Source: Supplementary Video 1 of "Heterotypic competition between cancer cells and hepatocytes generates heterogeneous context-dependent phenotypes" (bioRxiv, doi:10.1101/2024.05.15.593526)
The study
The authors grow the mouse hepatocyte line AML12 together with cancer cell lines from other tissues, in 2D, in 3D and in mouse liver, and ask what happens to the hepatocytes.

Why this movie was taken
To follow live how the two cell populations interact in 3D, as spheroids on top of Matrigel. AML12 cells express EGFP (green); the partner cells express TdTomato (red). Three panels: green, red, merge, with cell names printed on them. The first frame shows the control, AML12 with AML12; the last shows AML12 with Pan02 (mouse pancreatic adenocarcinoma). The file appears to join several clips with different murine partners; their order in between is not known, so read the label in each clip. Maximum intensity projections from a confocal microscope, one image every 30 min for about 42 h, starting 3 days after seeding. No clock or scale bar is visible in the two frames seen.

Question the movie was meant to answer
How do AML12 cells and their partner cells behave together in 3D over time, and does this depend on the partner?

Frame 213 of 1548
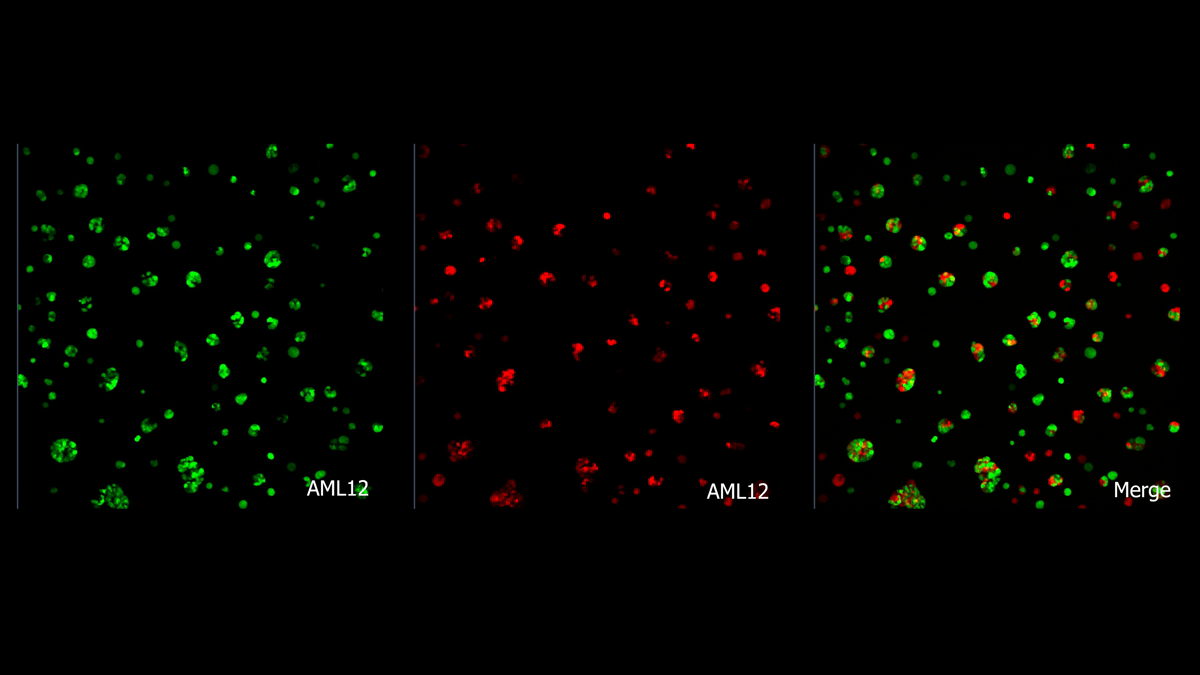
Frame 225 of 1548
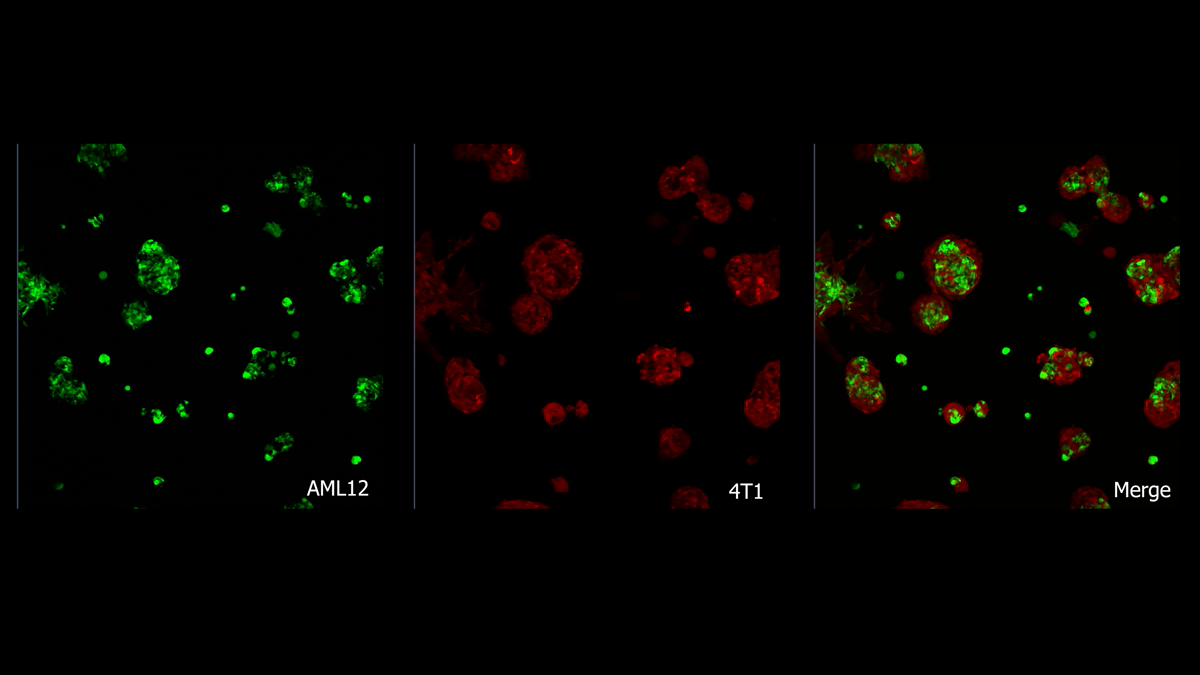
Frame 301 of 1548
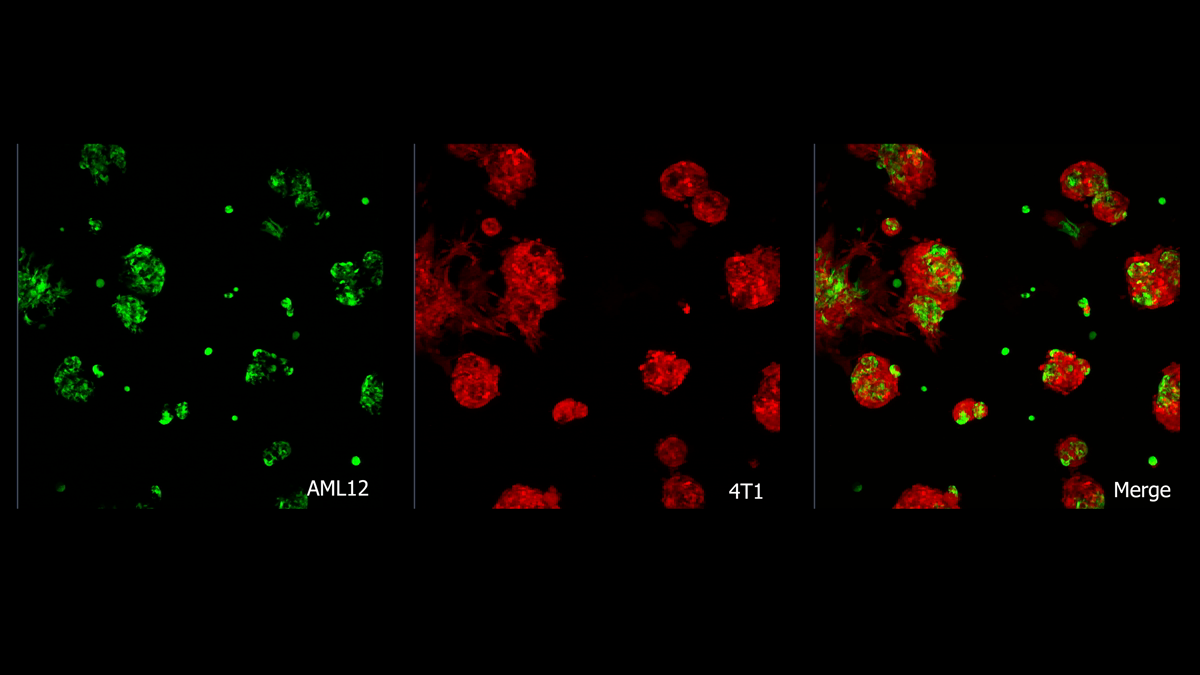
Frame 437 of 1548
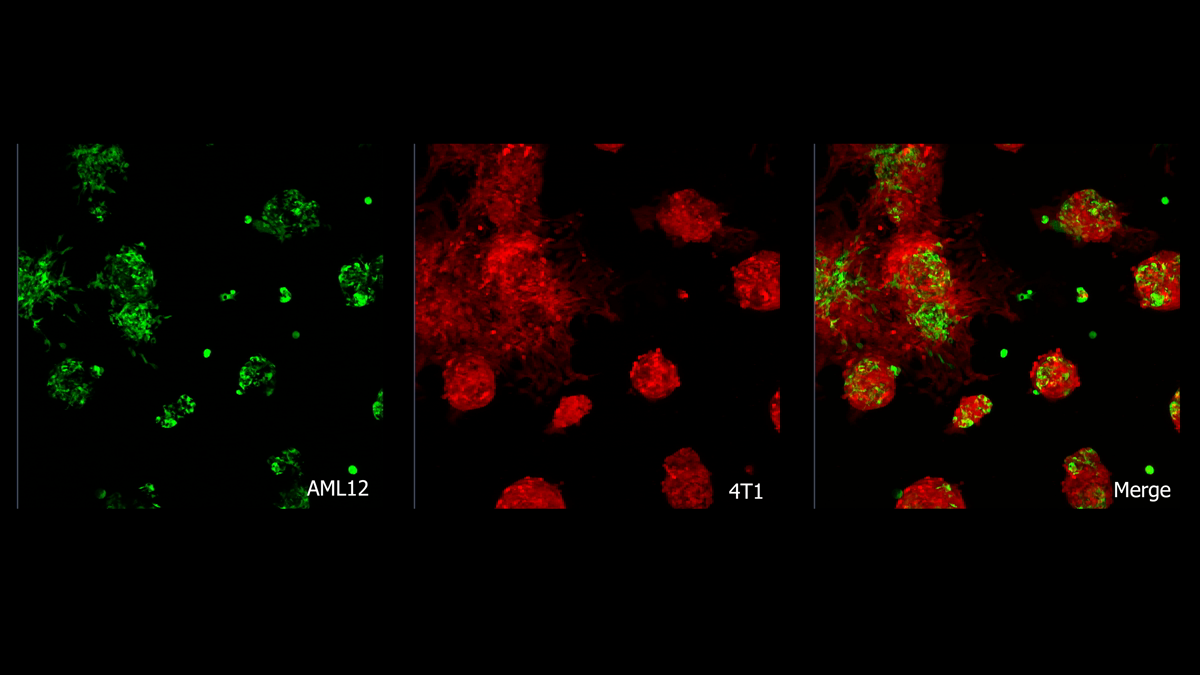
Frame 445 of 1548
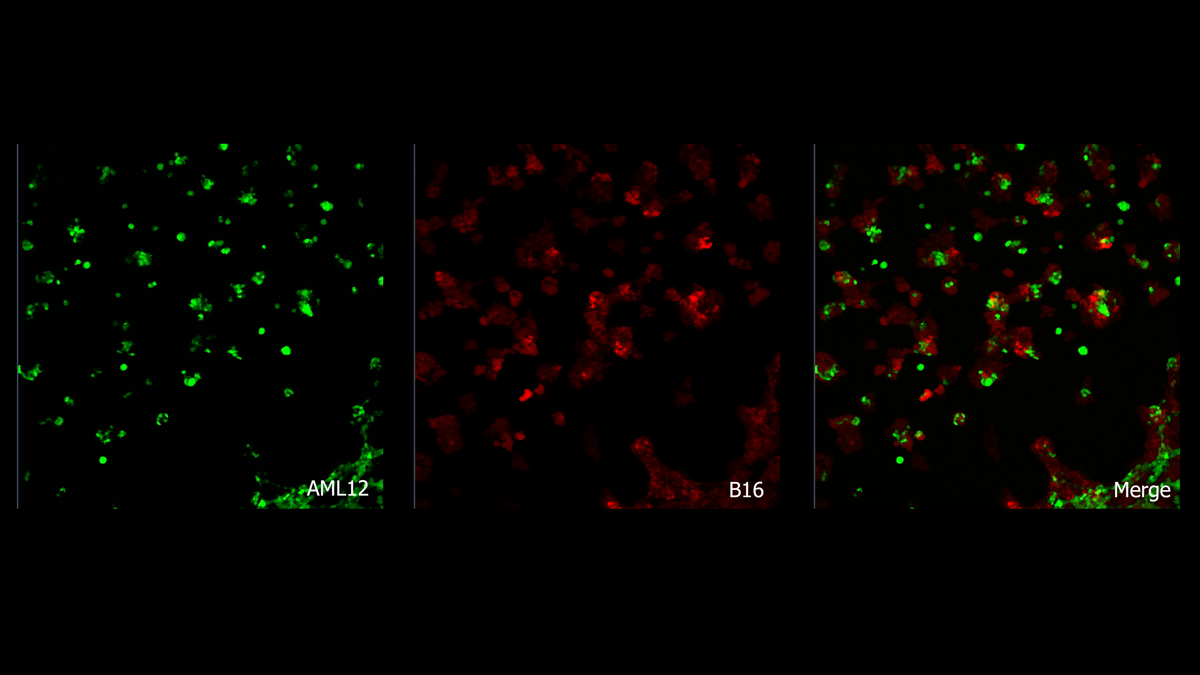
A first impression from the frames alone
A 4T1 minority held by AML12 does not expand while 4T1 majorities do. In this body a small 4T1 piece starts at one end of an AML12 group, stays about the same size through the clip, and at the end appears partly ringed by AML12. In the same field larger 4T1 groups widen, fuse and spread. Competition between cell populations can depend on local majority (established in other systems). I infer that a few 4T1 cells among hepatocytes may be restrained, or may be too few to start expansion. Only one such body is clear, and a projection cannot prove enclosure.

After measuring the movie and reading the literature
Few cancer cells among hepatocytes: no restraint shown
A tiny clump of mostly liver cells with a little breast cancer in it barely changed over most of a 42-hour movie, and 2 of 2 such clumps followed to the end behaved so, but no lasting cancer-only clump of that size was there for comparison, so nothing shows that the liver cells held the cancer back.

Can hepatocytes hold a few 4T1 cells in check when they outnumber them locally? The test this needs, a lasting 4T1-only body of the same size, is not in the movie; nor are nuclear counts or a cycling marker. So the cause cannot be decided here.

What is seen is partly as described. A tiny isolated body carries a bright red piece among AML12 cells and can be followed through the clip. The red does not begin at one end: AML12 lies on both sides from the first frame. Its area rises from 54 to about 80 px while red brightens across the panel, then stays at 82-96 px. After that, integrated red is unchanged, though the core is saturated. Green covers 5 of 27 bright red pixels at first and 33 of 44 at the end, with no bleed-through. Covering, rotation and engulfment cannot be told apart.

The counts that favour restraint: 2 of 2 AML12-majority bodies followed to the end were nearly flat, a third was flat until captured, and the 1 of 1 4T1-majority pair followed to the end gained about 60%. A pooled comparison across lines agreed on one of three measures.

The counts against: two part-tracked 4T1-majority bodies gained only x1.16 and x1.21 on fixed-threshold area, no more than the named body's x1.20, although they gained more on half-maximum area. The one 4T1-only body of similar size did not widen by half-maximum in the short time it stayed alone. In CT26, 8 minority and 8 other bodies did not differ on any of four measures. The AML12-only control shows a weak composition trend with no cancer cell present. The dramatic growth elsewhere is largely spreading and fusion, and bodies that stay unfused are a selected sample.

The passages read do not discuss local ratio, and its 3D figures plot only AML12 volume. Its 2D cultures start with AML12 at 3:1, and several lines expand from that minority. The nearest experiment opened found that hepatocyte spheroids at 15:1 did not slow liver tumour spheroids, whereas non-parenchymal cells did. Suppression of surrounded cancer clusters is known in thyroid co-culture.

I conclude that 4T1 in two small AML12-majority bodies changed little. Small numbers, isolation and selection are the simplest account, by inference. Restraint by hepatocytes is untested.

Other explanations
1. Restraint of 4T1 by a local AML12 majority, about 8%. For: 3 of 3 AML12-majority bodies nearly flat while alone, 1 of 1 fully tracked majority pair grew. Against: composition and total size change together; no lasting 4T1-only control; CT26 shows none; the AML12-only control also shows a weak composition trend (rho -0.37, p 0.004; integrated red p 0.02), so part of such a trend can arise without cancer cells.
2. The red piece is a sick or condensed cell, or one being covered or engulfed by AML12, about 14%. For: already saturated at frame 226 when other red-bearing 4T1 bodies peaked at 27-223, compact, increasingly overlapped by green. Against: it changes shape, keeps its brightness and shows no clear fragments; projection cannot separate covering, rotation and engulfment. It would not explain the other flat bodies.
3. Focus or drift artefact, about 3%. Against: 3 of 3 lone green cells shift only about 1-3 px; growth was measured after the ramp.

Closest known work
Nearest: PMC10040241 (opened at passages): mouse liver tumour spheroids mixed 1:15 with primary hepatocyte spheroids grew at a rate similar to tumour spheroids alone; non-parenchymal cells, not hepatocytes, suppressed growth. Same: small tumour part among many liver cells in 3D. Differs: primary cells, liver tumour, preformed spheroids. It speaks against restraint by hepatocytes.
PMC8016217 (opened at passages): normal thyroid cells around small anaplastic cancer clusters suppress their growth while cancer cells trigger apoptosis of neighbours. Same: surrounded cancer minority. Differs: thyroid, coverslip co-culture.
PMC7921689 (opened at passages): two breast cancer lines in spheroids seeded at 0-100%, analysed as frequency dependent; both appeared to grow faster at first when MDA-MB-231 started rare. Differs: cancer against cancer.
Not opened: PMC5686836 (hepatic niche and MDA-231 outgrowth).
Left as new: only that 2 AML12-majority bodies with some 4T1 stayed nearly flat; no mechanism.

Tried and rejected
Pooled cancer clips, small bodies: minority half-maximum growth was lower (median 1.00, n 9, against 1.38 and 1.45, n 12 and 4; p 0.012), but not fixed-threshold area (p 0.63) or integrated red (p 0.20), and minority bodies were almost all CT26. Within CT26 (8 against 8) no measure differed, so I treat it as dependent on line and measure; it still went against my reading. The CT26 body with a x4.6 red gain brightened in green too, so it is weak counterevidence. The 2D movies: red falls with fading in movie 2 and rises in movie 3, with no isolated bodies, so neither is a test. 'Artefact' is used here for selection and small numbers, not for a false signal: the flat bodies are real.

